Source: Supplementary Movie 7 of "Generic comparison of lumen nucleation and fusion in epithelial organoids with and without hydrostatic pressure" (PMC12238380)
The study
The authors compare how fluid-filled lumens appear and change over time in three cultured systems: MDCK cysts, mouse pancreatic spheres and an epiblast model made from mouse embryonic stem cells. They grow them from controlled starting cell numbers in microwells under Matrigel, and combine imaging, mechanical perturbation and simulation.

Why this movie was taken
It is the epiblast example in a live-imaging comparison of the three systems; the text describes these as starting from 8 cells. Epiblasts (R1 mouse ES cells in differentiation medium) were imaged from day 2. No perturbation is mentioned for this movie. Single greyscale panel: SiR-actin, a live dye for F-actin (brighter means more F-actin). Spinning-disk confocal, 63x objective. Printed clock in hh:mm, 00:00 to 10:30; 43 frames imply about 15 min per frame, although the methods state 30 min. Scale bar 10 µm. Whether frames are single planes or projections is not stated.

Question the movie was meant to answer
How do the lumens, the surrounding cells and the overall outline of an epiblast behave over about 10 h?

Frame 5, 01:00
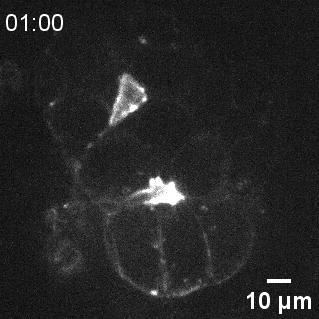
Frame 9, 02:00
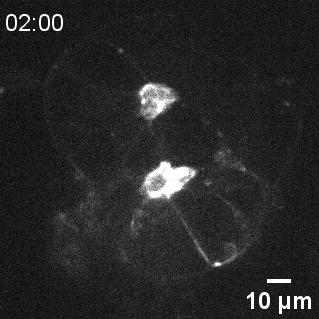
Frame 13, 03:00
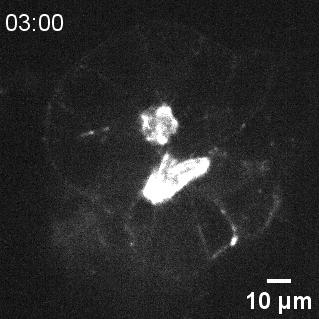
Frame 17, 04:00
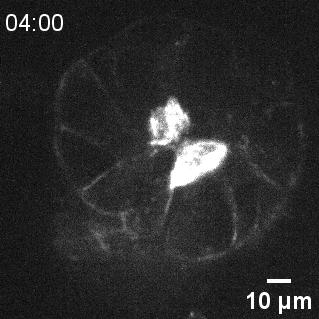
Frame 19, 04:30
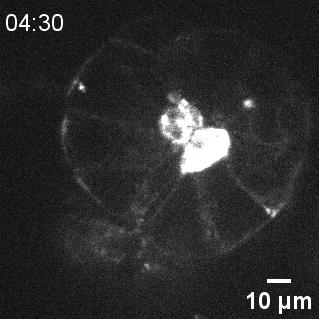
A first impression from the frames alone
A small separate F-actin streak appears to travel inward and join the upper lumen before the two main lumens meet. Seen: at 03:00 a short, broken F-actin streak lies about 18 µm from the upper lumen's edge, in line with its middle. A similar focus is about 14 µm away at 03:15 and about 3 µm away at 03:30. It touches the rim at 03:45, and by 04:00 a bright strand forms a foot on that corner of the lumen. The lumen's own edge on that side hardly moves meanwhile, so lumen drift does not explain the closing gap. The earlier notes missed this. Known: in MDCK and other epithelia, new apical foci can form at midbodies or along lateral contacts and then join the main lumen. Inference: this may be a third, much smaller apical focus, or a cytokinetic furrow or midbody drawn to the apical surface. Either would mean that small foci feed the lumen as well as lumen-lumen fusion. Limits: at 15 min sampling, these may be different structures or a border crossing the plane.

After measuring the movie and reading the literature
Actin speck's trip to a lumen not shown
In one mouse stem-cell cluster a short actin streak appears beside a small cavity and a spot is later seen at the cavity's edge, but this single case was filmed too sparsely to show that it is one moving object, and its nature is untested.

The tests that would settle this (finer sampling, a z-stack, apical and midbody markers) cannot be run on this file. The one test of directed motion that could be run gave no clear support.

The epiblast model is a ball of stem cells around actin-rich lumens. The first reader saw a small actin streak left of the upper lumen that seemed to move in and join it between 03:00 and 04:00. This is one event in one movie.

The signals exist. At 03:00 there are two spots in line, 28 and 15 SD above background; at 03:15 there is one. The inner spot's place is empty at 02:45 and 03:30. At 03:30 a compact focus sits just outside the lumen, and by 04:00 there is a foot at its corner. The lumen's edge stays still from 03:00 to 03:45, as the reader said.

The journey is weaker than described. The inner spot stays within about 0.6 µm from 03:00 to 03:15, while the outer one fades and shifts the streak's centre inward. The rest is a single 12 µm jump with nothing in between. Only 37 of 327 bright spots have a partner in place one frame later. Generous linking gives inward-and-merge chains in 28/165 cases forwards and 23/167 backwards, so there is no clear inward bias; both exceed the 5.6% of shuffled frames, so pure chance is not the whole story. Lumens carry feet in 30 of 43 frames, though not at 03:00 or 03:15.

What could it be? One division followed in the same flank is a useful control: a round cell at 05:45-06:00 has two lobes at 06:15, and a radial border with a bright spot follows at 06:30-06:45, of similar brightness to the streak. So a furrow or midbody is a serious candidate. But no rounded mother cell was found before 03:00, the later border has another angle, and the control's spot was not seen to travel. Separate spots on cell contacts are at least as likely. A third microlumen is least supported: no hole, no apical marker.

The parts of the source paper read do not discuss the streak. Fig. 4b skips 03:00 and 03:15; the text attributes fusion to cell motion, reports epiblast lumens in rosettes of about ten cells and holds that microlumens cannot expand at low pressure. None of the three other movies opened can test it. The nearest known result is midbodies migrating to the apical midline in the worm gut.

Seen: separate real actin signals. Untested: that they are one object, and what it is.

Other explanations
Third small apical focus or microlumen joining the upper lumen: about 7%. For: actin-rich, and a compact spot is at the rim at 03:30. Against: no hole seen, no apical marker, far dimmer than the lumens in frames 13-14 (peaks 96-138, lumens saturate), and the paper reports epiblast lumens only in rosettes of about 10 cells.
Debris, vesicle or apoptotic fragment: about 5%. For: ring-like bodies and blebby clusters occur in frames 16 and 23-26. Against: the streak is linear.
Noise, drift, repeated frame or display change: under 3%. Signal 15-28 SD, frame differences 9.7-14.6 with no repeat, smooth background rise, lumen edge steady. For it: the lumens saturate, so joining at the rim is hidden at the display range that shows the streak.
Inward motion of a whole cell carrying the focus: not excluded, since the paper reports centripetal motion in this organoid, but 12 µm in one interval after none in the last is a poor fit.

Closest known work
Nearest opened: PMC6983721, C. elegans gut midbodies migrate to the nascent apical midline over about 30 min. Same: a focus reaching the apical side on a similar timescale. Differs: labelled midbodies, dense sampling, worm. Left as new: only a possible unlabelled example in a mouse epiblast model, unproven.
PMC12238380 (source, opened): same movie; two-lumen fusion, nothing on small foci in what was read.
PMC4976216 (opened, title to introduction passages): cingulin and branched actin recruit the apical initiation site around the midbody. Differs: first lumen, markers present.
PMC5715026 (opened): furrow geometry sets lumen position in kidney cells, with actin marking the site. Differs: two-cell stage, no moving focus.
PMC9753465 (opened, passages): mouse ES clusters place the apical site by adhesion without division, with midbody tethering as a parallel route. Same cell type; differs: de novo polarisation, no focus joining an existing lumen in the passages read.
PMC5117205 and PMC4822036 (search result only): midbody or cleavage site and lumen placement in MDCK.

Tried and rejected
Lumen drift: rejected, edge steady in frames 13-16. Noise: rejected. Repeated frames: none. Continuous inward motion: not supported. Directional bias: not clear, 28/165 forward against 23/167 reversed; this test is permissive, includes basal spots and limits the claim without disproving the event. It also goes against pure chance, since both exceed the shuffled 5.6%. Rounded mother cell before frame 13: not convincingly found, while the frame 24-26 division is clear. Streak as part of the later radial border: angle differs. Feet as a special event: present in 30/43 frames, though absent in frames 13-14.

